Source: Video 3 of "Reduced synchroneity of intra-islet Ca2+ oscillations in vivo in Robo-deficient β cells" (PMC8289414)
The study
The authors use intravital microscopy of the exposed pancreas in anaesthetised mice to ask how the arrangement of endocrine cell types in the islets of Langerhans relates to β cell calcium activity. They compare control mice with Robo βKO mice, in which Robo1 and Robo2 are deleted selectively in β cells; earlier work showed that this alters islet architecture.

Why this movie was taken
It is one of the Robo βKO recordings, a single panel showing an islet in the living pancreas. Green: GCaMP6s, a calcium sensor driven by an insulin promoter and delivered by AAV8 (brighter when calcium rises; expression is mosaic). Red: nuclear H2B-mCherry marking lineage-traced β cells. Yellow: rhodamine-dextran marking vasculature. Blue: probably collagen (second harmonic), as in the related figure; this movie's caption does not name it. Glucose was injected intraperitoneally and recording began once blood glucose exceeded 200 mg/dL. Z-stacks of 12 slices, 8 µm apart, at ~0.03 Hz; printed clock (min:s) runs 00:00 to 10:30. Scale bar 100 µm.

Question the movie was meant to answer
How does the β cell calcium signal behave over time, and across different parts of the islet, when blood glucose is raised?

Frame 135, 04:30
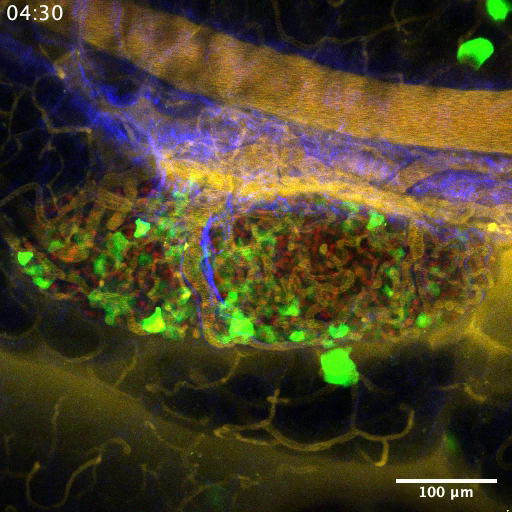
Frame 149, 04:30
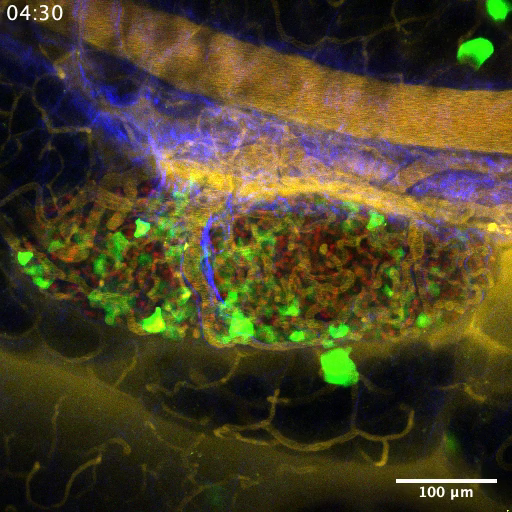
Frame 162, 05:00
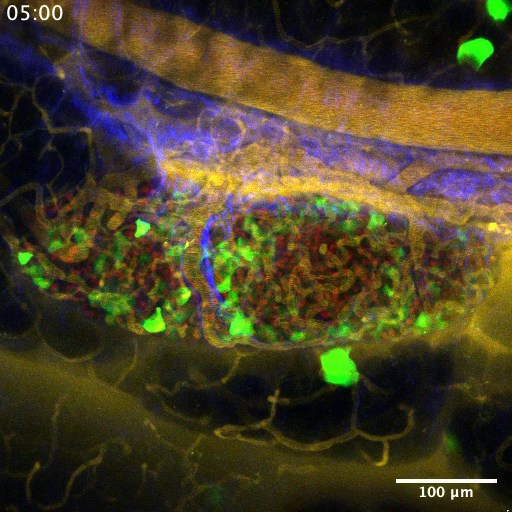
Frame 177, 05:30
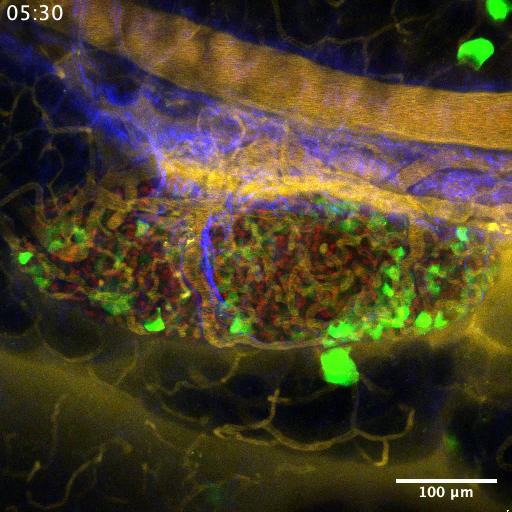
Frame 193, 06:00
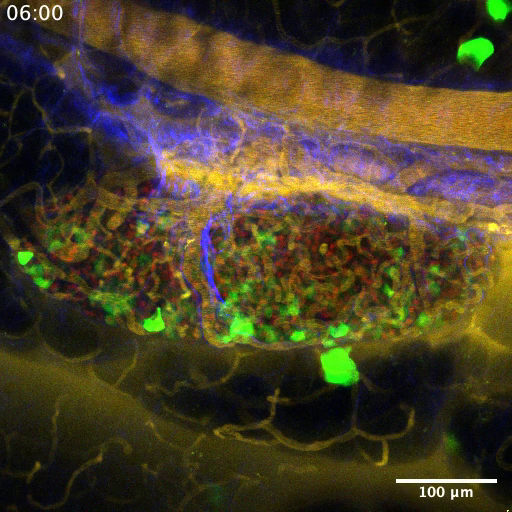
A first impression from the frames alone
The break between the two rhythms is only a few cells wide. Two bright outer-margin cells roughly 40 µm apart belong to different groups. The one nearer the far end is high with the far end at 05:30 and 07:30, when the one nearer the base is dark. At 06:30 the base-side cell is high and the far-end-side cell is dark. No vessel or collagen as prominent as the dividing vessel is visible between them. So sharp a break in apparently continuous tissue suggests a local loss of β-β contact, perhaps intermixed α or δ cells, which altered islet architecture could produce. That cause is a guess. The far-end-side cell also stays high longer than the chain at 03:00 and 06:00, so border cells may receive input from both sides.

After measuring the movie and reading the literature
Islet's two calcium rhythms meet abruptly
In one mutant mouse islet, two groups of insulin cells pulse at different rates (about every 114 and 98 seconds) and meet within a few cells; the paper already maps this boundary.

The cause proposed by the first reader, loss of b-b contact, needs staining or dye-coupling in this islet, which do not exist here. It stays untested. The observation itself is right, in one islet.

The file holds 22 time points 30 s apart. At all three cited times the border cell and the base-side cell, about 42 um away, are in opposite states. This is more than a delay. After removing slow trends, 54 of 54 fitted spots in the left lobe and base side follow a 114 s period, and 21 of 21 beyond the break follow 98 s; 10 of 85 spots fit neither. No shift of up to three time points aligns the two groups.

The two refutations offered by the first reader fail for the domains. Different periods exclude one phase gradient, and the paper's slice map shows the domains touching within single optical sections, though separated in deeper ones. The frontier is a step near x=320 followed by a mixed zone of about 50-60 um. Its exact position is less sure: a blind scan was almost flat, and few spots lie in the zone.

The dividing vessel and collagen do not mark the frequency change: the period is the same on both sides of it, and correlation at 60-100 um is 0.66 across it against 0.24 across the break. Yet that side is not one uniform domain; the paper splits it into several areas at r>=0.70. The break is also not free of vessels: a marginal vessel turns inward right beside the border cell. Two fused islets would look much the same. Slow sampling makes the absolute periods less certain than the split.

Border cells hearing both sides is only suggestive: 3 of 5 frontier or far-side sites gain from the base rhythm, the named border cell does not reach p<0.05, and a lagged far rhythm explains much of its long high phase.

Separate blocks occur in 2 of 2 other asynchronous knockout movies and in none of 3 synchronous movies. The narrow frontier recurs in video 5 but not in video 4, where the change is gradual. So sharpness is not a general feature.

The paper already colours these two areas, plots their traces with about five and six peaks, and describes spatially distinct synchronous areas. Fig 5 and Fig 4-supplement 3, opened afterwards, add no border measurement. What remains is a width, a count and a caution about the vessel: a small addition.

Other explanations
1. One wave or phase gradient: about 3%. Different cycle counts; r at most 0.21 at any lag.
2. Different depths, not neighbours: about 7% for the two domains, which touch in z4, z6 and z8. Depth of the two named cells themselves is not measured. A slice-time offset of up to 30 s could fake a lag, not a period.
3. Aliasing at 30 s: about 10% for the absolute periods (true periods near 41 and 43 s would look the same; my arithmetic). The split into two domains survives. Video 4 does have fast spikes on slow cycles.
4. Vessel or matrix barrier: about 15%. The sharper still shows the marginal vessel turning into the islet at about x=327, beside the border cell (position by eye). This goes against the first reader's impression that nothing lies there. A larger vessel elsewhere does not change the period.
5. Two fused or adjacent islets or lobes: about 25%, overlaps with the main reading. Video 5, with the sharpest frontiers, also looks lobed.
6. Local glucose supply: about 10%. The paper finds normal 2-NBDG arrival in other islets.
7. Optical haze as source of the border blend: sideways spill falls from 52 to 3 grey levels in 10 px and 0.3 in 12 px, so not across 42 px. Cells overlapping in the projection remain possible.

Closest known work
Nearest: PMC8289414 (opened; source): same islet, both domains mapped and traced. Left as new: the measured width and the counts on either side, the same period across the dividing vessel, and a suggestive mix at the frontier.
PMC3554663 (opened, passages; mouse slices): separate cell groups switch on at different times, then waves; these are delays, not two sustained frequencies.
PMC9274093 (opened, passages; NOD mice): coordinated area 0.58 or 0.32 in two clusters; no border described in passages read.
PMC1991600 (opened, passages; model): fewer couplings lower synchrony, but clusters tolerate much cell loss; not a border study.
PMC8118513, PMC10803032: abstract openings only.
Benninger 2008 (cited by the paper) and Rocheleau 2004 (recalled) were not found in the search and not read.

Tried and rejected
A common rhythm with delay; drift; repeated frames as extra samples; sideways optical spill as source of the border blend; the dividing vessel as the frontier. A blind single-split scan was too flat to fix the position. Period counts without trend removal gave 8 exceptions, gone or unfitted after trend removal. The narrow frontier as a rule for asynchronous islets failed in video 4. A cluster of edge pixels in video 5 looks like motion and was not counted.

